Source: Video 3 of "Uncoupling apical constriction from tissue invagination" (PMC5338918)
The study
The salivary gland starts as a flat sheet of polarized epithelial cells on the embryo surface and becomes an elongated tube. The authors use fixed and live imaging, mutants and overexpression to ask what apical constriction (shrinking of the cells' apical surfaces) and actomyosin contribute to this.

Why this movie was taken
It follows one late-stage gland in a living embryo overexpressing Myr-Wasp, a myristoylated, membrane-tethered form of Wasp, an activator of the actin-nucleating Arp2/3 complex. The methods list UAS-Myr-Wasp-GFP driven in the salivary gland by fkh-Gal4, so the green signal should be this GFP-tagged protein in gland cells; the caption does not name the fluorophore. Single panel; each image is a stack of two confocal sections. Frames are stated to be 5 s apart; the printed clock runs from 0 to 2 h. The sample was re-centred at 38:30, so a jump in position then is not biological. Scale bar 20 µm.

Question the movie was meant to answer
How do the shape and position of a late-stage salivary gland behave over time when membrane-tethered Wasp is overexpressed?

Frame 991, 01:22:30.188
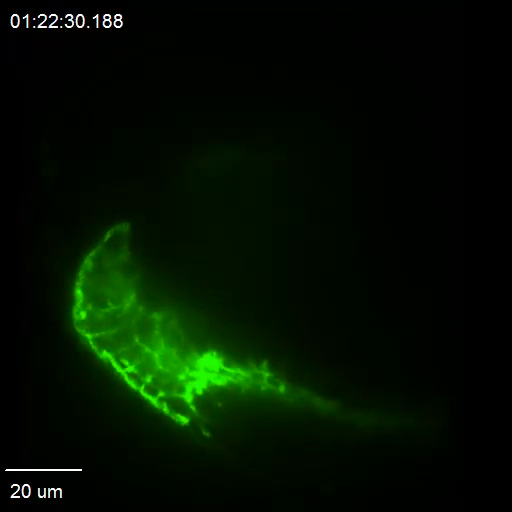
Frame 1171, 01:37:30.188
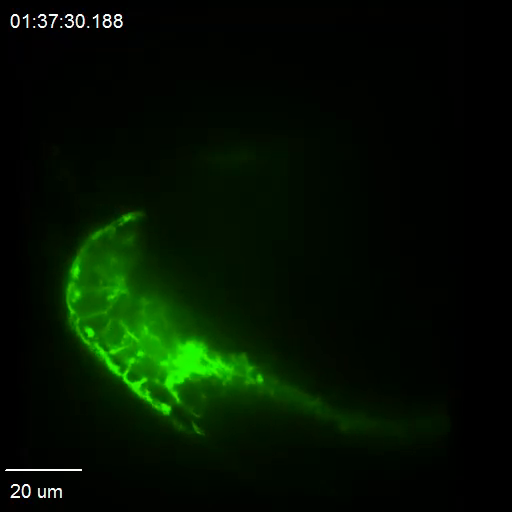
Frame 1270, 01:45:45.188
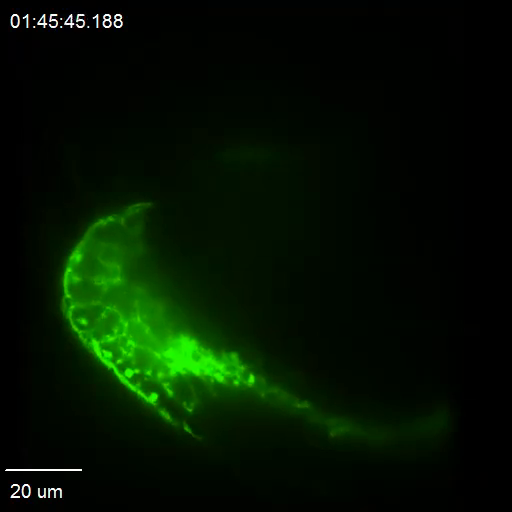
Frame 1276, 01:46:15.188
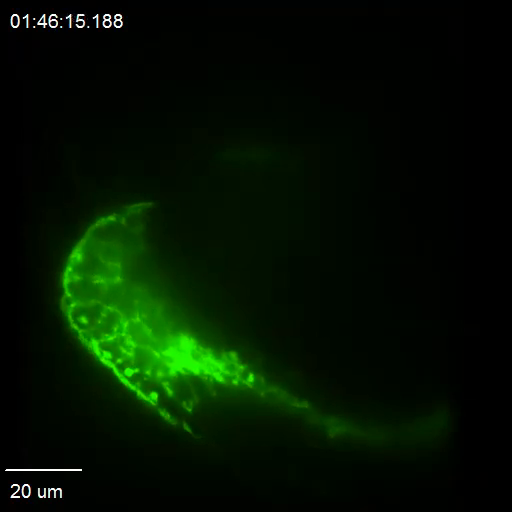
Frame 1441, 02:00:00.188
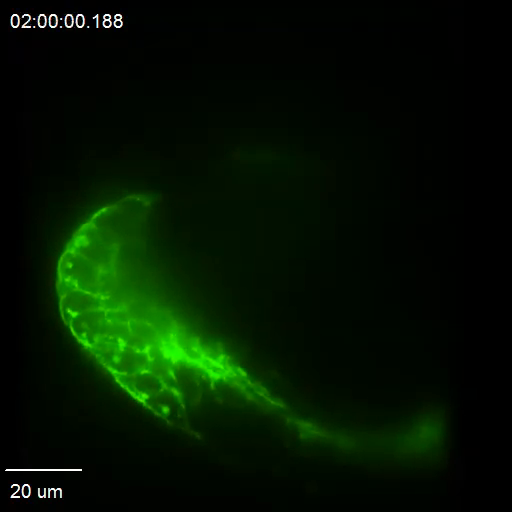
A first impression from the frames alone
Trailing thread stays almost fixed outside while the gland slides away. Seen: a thin process appears at about 01:10; its outer end moves only a few micrometres in total while the corner advances much farther, and it reaches about 16 µm by 01:45. Faint filaments span the space behind the corner and no recoil is seen by 02:00. Inference: it is a retraction fibre attached to external tissue. It also provides an internal reference showing that the gland moves relative to something nearby, so uniform whole-embryo drift cannot explain all the motion. Persistent rear adhesion could be a specific defect if Myr-Wasp impairs detachment.

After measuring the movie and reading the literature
Trailing thread's end mostly stays put
As this one gland turns out onto the embryo surface, a thin process trails behind its rear corner, and for parts of the hour its outer end stays nearly still while the corner moves on, but whether it is stuck to something, and to what, was not tested.

First, what is missing: no neighbour, integrin or matrix label, no laser cut, no full 3D stack and no wild-type late gland. Attachment, tension and any Myr-Wasp effect are therefore untested. Everything below is one process on one gland.

The authors report that this internal gland turns out onto the embryo surface, and Figure 6M draws the embryo boundary along its outer edge. The rear corner is thus the margin of a sheet at the surface.

A thin process appears behind it by about frame 844. My first version said its end moves at half the corner's speed. That was wrong for the outermost end: I had followed the brighter body. A ridge-end measure that recovers a planted 8 µm shift as 7.9 puts the end at 32.1 µm at frame 880, 29.3 at 1081, 29.4 at 1240 and 28.6 at 1279. For 13 minutes, 1 of 5 windows examined, it stands still while the corner advances about 5 µm. A tip is at 29.0-29.5 again at frames 1426-1438. Net, about 3 µm against about 17 for the corner. The length at 01:45 is about 14.5-15 µm, near the 16 stated.

Several measurements cut the other way. In 4 of 5 windows the end creeps forward by about 2-4 µm per 10 min. Between frames 1321 and 1420 it reads 24-28 µm, and then it jumps 4.8 µm outward within 30 s. Dimming alone can cause a retreat of this size (29.4 to 25.7 in a scaled frame), so fading and refocusing of one end is possible, but so is a new membrane. At the start, an older tip at about 36 µm fades in place as the thread appears. The two lines converge at frames 835-838, so they may be two sides of one triangular cell, or different membranes. Filaments behind the rear edge are present from frame 1.

The most likely account, at about 0.5, is a rear cell drawn out because its tip remains joined to unlabelled surface tissue. A succession of membranes in a thin section is the main rival, at about 0.3. A free retraction fibre is less likely. The useful part of the first reader's inference holds: a nearly still end beside a moving corner is not uniform drift. 'No recoil' says nothing, since the end fades.

The other two movies cannot serve as controls. The source does not mention the process in the passages read, and opened work on gland migration describes protrusions and matrix needs, not this. Trailing fibres in general are well known (abstract). Interest is low to modest.

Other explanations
1. Succession of membranes entering the thin section (about 0.3). For: wedge tip fades from contrast 66 to 5 in place while another line appears; 4.8 µm jump in 30 s at frames 1420-1426. Against: the first handover may be two sides of one outline; the second returns to the earlier position, as a refocused same end would.
2. Free retraction fibre stuck to matrix or mesoderm, as the first reader proposed (about 0.1). For: thin, nearly still end. Against: it lies on the line of the embryo surface (Figure 6M) and often looks like a cell outline.
3. Contact with the vitelline membrane (about 0.07). For: outer contour. Against: forward creep; membrane not imaged.
4. Whole-embryo drift or focus alone (about 0.03). Drift cannot give a still end with a moving corner; focus or brightness probably explains the fading.

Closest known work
Nearest: PMC5338918 (source; passages and Figure 6 opened). Same movie and evagination; what is left is the slow-moving rear end and its growing gap to the corner.
PMC3711039 (passages opened): gland cells migrate by distal basal protrusions; some proximal cells stay at the surface in gyc76C and LanB2 mutants. Same tissue; no trailing process behind an evaginating gland in the passages read.
PMC3174947 (passages opened): integrins and laminins in embryonic migration; mostly visceral muscle cells.
PMC9786993 (abstract only): long thin retraction fibres left by migrating cells, the same kind of structure in general.

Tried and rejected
My first reading (end moves at half speed, therefore artefact) was withdrawn after checks. One-dimensional template tracking of the end (31.4 to 25.7 over frames 880-1270) followed the body and was never checked on a planted shift. Fine-step 2D tracking under-read a planted shift (10.0 of 15.5 px), and coarse-step tracking recovered about 70-80 %, so its distances are lower bounds. Simple brightness edge: threshold-dependent. Dim haze as fixed mark: unusable. Optical flow at the process: mixed, about 0.3-0.6 µm per 5 min from frames 1000 and 1360, 1.2-2.8 from frames 640, 820 and 1200. Other movies as controls: unsuitable.

